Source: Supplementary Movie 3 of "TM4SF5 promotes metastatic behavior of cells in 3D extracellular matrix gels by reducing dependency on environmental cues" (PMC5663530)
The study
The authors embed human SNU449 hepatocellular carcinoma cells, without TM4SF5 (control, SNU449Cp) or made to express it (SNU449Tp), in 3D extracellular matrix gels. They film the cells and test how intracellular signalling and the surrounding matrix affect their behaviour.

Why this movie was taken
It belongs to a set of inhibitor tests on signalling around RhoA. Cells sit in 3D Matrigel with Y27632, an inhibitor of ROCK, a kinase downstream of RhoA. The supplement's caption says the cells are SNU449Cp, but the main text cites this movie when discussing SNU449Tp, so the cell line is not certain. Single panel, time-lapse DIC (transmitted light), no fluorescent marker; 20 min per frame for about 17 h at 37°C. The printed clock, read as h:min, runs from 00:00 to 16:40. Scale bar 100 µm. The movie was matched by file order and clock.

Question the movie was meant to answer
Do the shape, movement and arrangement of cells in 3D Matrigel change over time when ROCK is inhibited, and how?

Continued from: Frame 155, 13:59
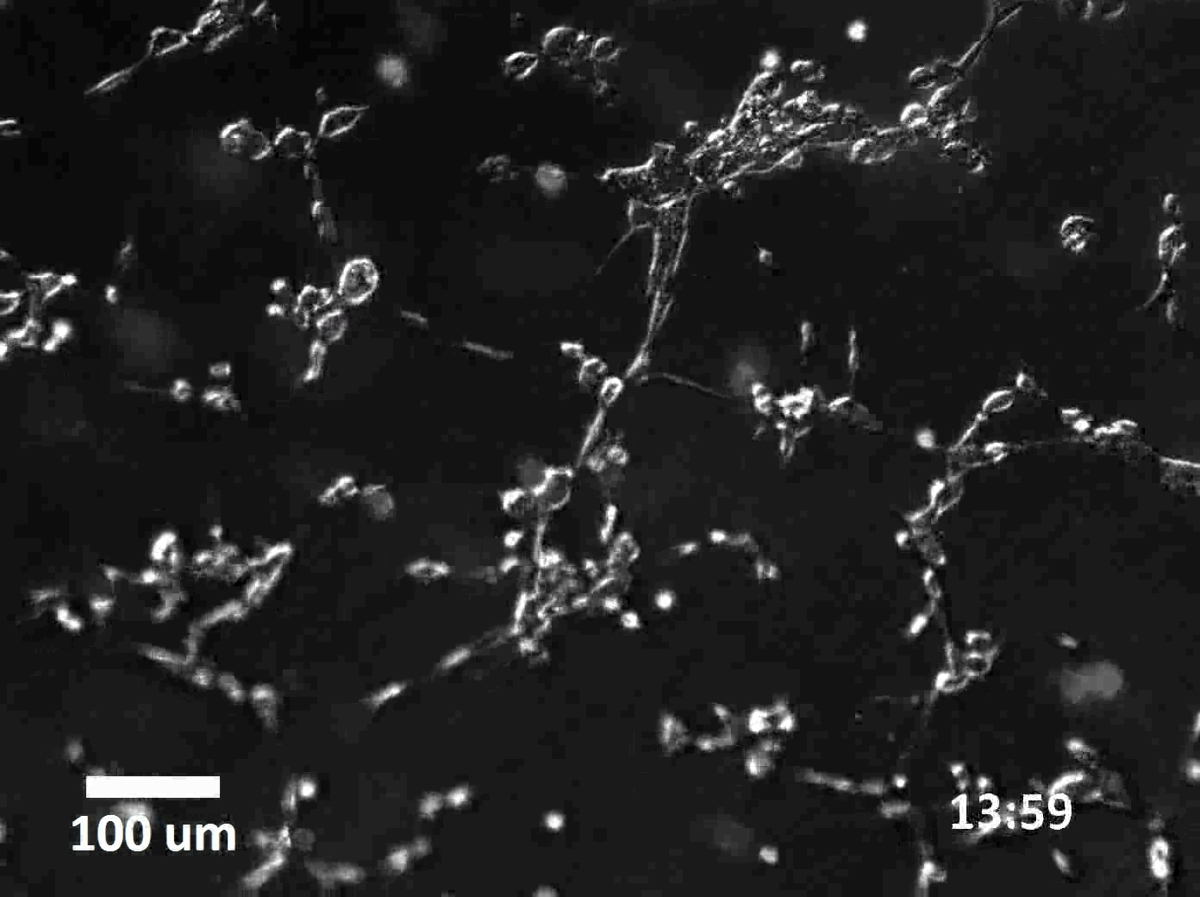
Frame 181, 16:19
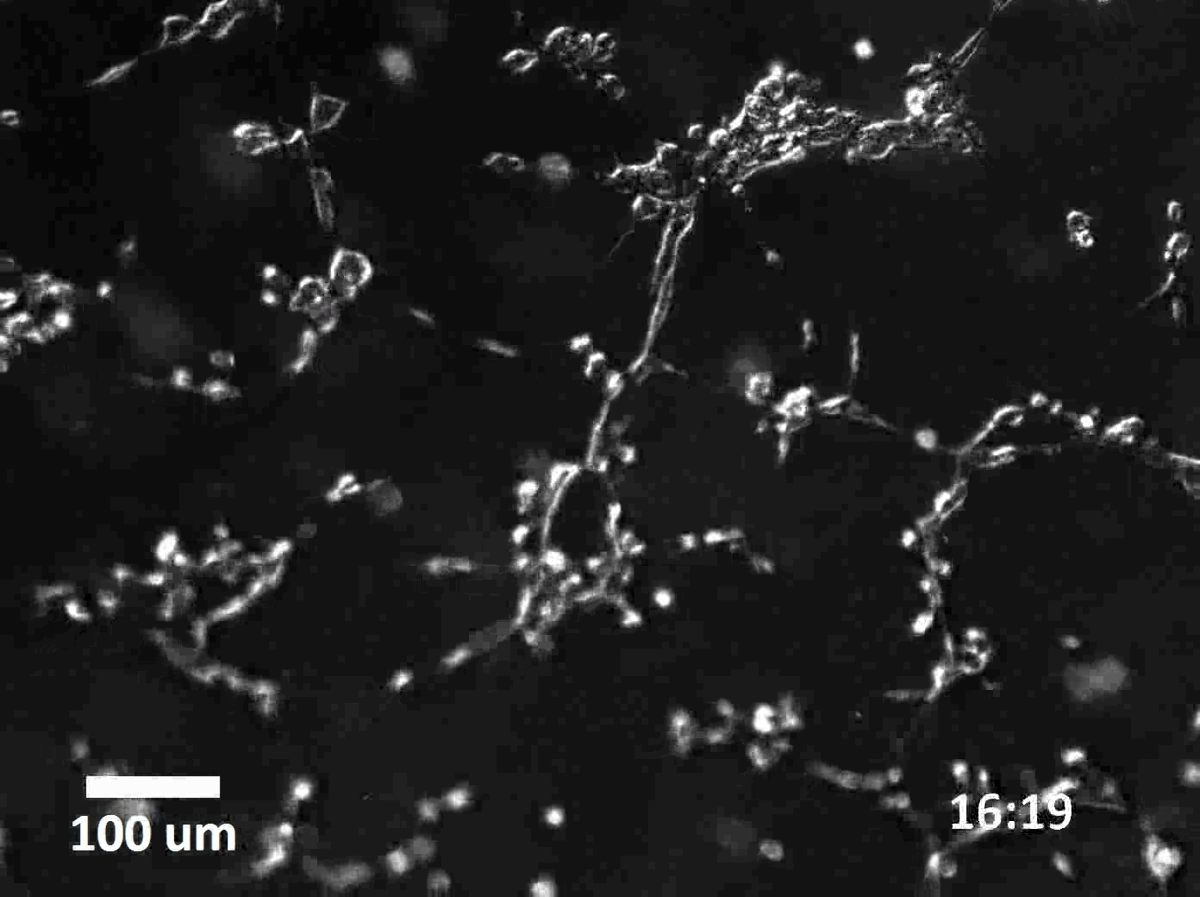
The cells are still reshaping the network, rounding open loops and exchanging one long bridge for another. The strand from the central bend toward the clump on its right, which had spanned the gap for nearly six hours, opens a gap along its length at about 14:19. Its clump-side part is gone by 14:39, and from 15:19 a stub about 30 µm long remains. A break that starts within the strand suggests thinning and rupture more than a clean release at the far end, although a very fine thread could escape DIC. The clump meanwhile reaches the other way: a tapered cell on its far side points at a bright round cell, which a fine thread ties to the right-hand column, leaving a small gap.

In the lower central cluster, a bulky cell body draws out by about 14:39 into a smooth, curved cord, leaving a clear oval space ringed by cells. Shared tension and retained cell-cell adhesion could produce this rounding. The upper cord, already double, loses the cells packed between its strands, which become straighter and more parallel. Along the right-hand arch, cells join into an almost continuous line while the older thread beneath it breaks by about 15:39.

The outlying spindle below the centre shortens into a rounder body and separates from the tail. Thus, despite Y27632, the cells keep extending, cohering and retracting, with little long-range movement.

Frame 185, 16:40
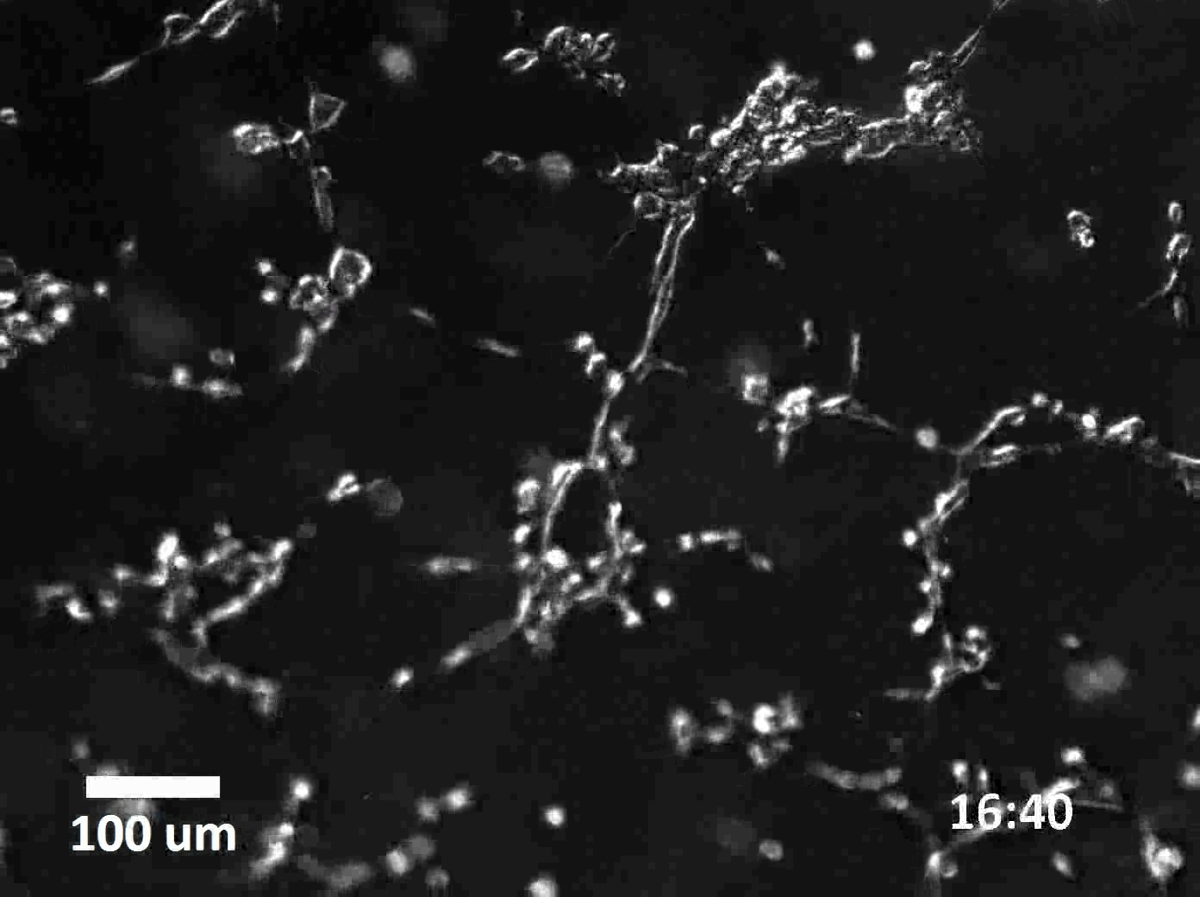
In this last 20 minutes the cells largely hold their arrangement. The central oval loop, paired upper cord, right-hand arch and the line from column to clump all persist, so this architecture is stable over minutes even though individual links turn over across hours. The changes are local, mainly a few small rounded bodies shifting against their neighbours beside the loop and at the edges of clumps, as loosely held or dying cells might do.

Over about 17 hours, then, cells that began mostly rounded, alone or in short chains formed a branched, multicellular network in the presence of Y27632, mainly by extending and remodelling processes, with little long-range movement. In the study's untreated films at a similar time, control cells are still round and scattered, whereas TM4SF5 cells have gathered into large, spiky aggregates. The cords here match neither. If these are control cells, they assemble far more than untreated ones; if they express TM4SF5, they assemble with less bulk gathering.

Strong ROCK activity may therefore be dispensable for this assembly. Against that, Y27632 suppressed network formation by another liver cancer line on Matrigel (PMC4169566) and by endothelial cells on fibrous matrices (PMC6327038). Drug efficacy was not measured here, and TM4SF5 status remains uncertain.

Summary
Carcinoma cells in a matrix gel generally grip it through integrins, extend by Rac-driven actin assembly, and pull through actomyosin, which RhoA–ROCK normally strengthens. With Y27632 present, most cells began compact, alone or in short chains (00:00). Within two hours some became spindles and neighbours tightened their contacts. By 03:39 long processes bridged the chains, and by 05:39 late-spreading cells were being recruited. A cord joined the upper cluster to the central chain by about 07:39 and became double by about 11:00, and a strand roughly 80 µm long reached a neighbouring clump by about 08:39. Links also shortened or failed throughout, so the network was remodelled as it grew. By 13:59 many surviving links were straighter and thinner. The long strand broke along its length at about 14:19 and shrank to a stub, while its clump reached toward the right-hand column instead. A rounded loop and a straight, paired upper cord persisted to 16:40. Cell bodies moved mostly over short distances, during local gathering and tightening. Residual myosin activity or passive elasticity probably supplied the tension.

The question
Partly. Shape and arrangement clearly change: rounded cells and short chains (00:00) become spindles and bridged chains (03:39), then a branched network (09:39) that straightens (13:59) and keeps its main cords and loop to the end (16:40). Movement is mostly extension, retraction and local gathering: cell-sized patches typically shift about 1 µm per 20 min, and the fastest tenth about 2 µm or more.

The study's two untreated films frame this. Control cells stay round and scattered, with typical shifts below 1 µm per 20 min. TM4SF5 cells spread, shift about 1–2 µm per 20 min (fastest tenth about 3–5 µm) and collect into bulky, spiky aggregates. The treated cells assemble far more than untreated controls, but travel less than untreated TM4SF5 cells and form thinner cords. So if the caption is right (control cells), the drug accompanies a large gain in elongation and assembly; if the text is right (TM4SF5 cells), it leaves assembly possible but accompanies less bulk gathering. The movie cannot decide between these. It is one field, already more linked at clock zero than either untreated field, with no measure of ROCK inhibition and no known pre-treatment time.

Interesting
First, cords straighten and the central loop rounds between 09:39 and 16:40, suggesting shared tension despite the drug, and the long strand breaks partway along. I am confident of the geometry, but not of the source of tension. In other systems Y27632 prevents or reduces network formation (PMC6327038, PMC4169566), so incomplete inhibition is a real alternative. Laser-cutting cords and measuring recoil, with phospho-myosin staining and added MLCK, MRCK or myosin II inhibition, would test this.

Second, processes cross cell-free gaps toward other clusters (03:39, 09:39), sometimes from both sides. Cells may follow strained or aligned matrix, respond to secreted cues, or simply keep the extensions that happen to make contact. Traction does gather matrix as endothelial cells form networks on Matrigel (PMC6327038), but guidance here is only a guess. Matrix-embedded beads and labelled laminin would reveal deformation and alignment, and tracking process angles would show whether growth is directed beforehand.

Third, small, bright, rounded bodies become prominent along cords and among clumps by 13:59 and 16:40. They could be rounded cells, blebs or dying fragments, so some apparent thinning might reflect cell loss. My confidence is low because the background darkens by about half during the film, and many cells in the untreated control film also come to look brighter. Caspase and viability dyes with nuclear and membrane labels, in treated and untreated gels, would distinguish these.

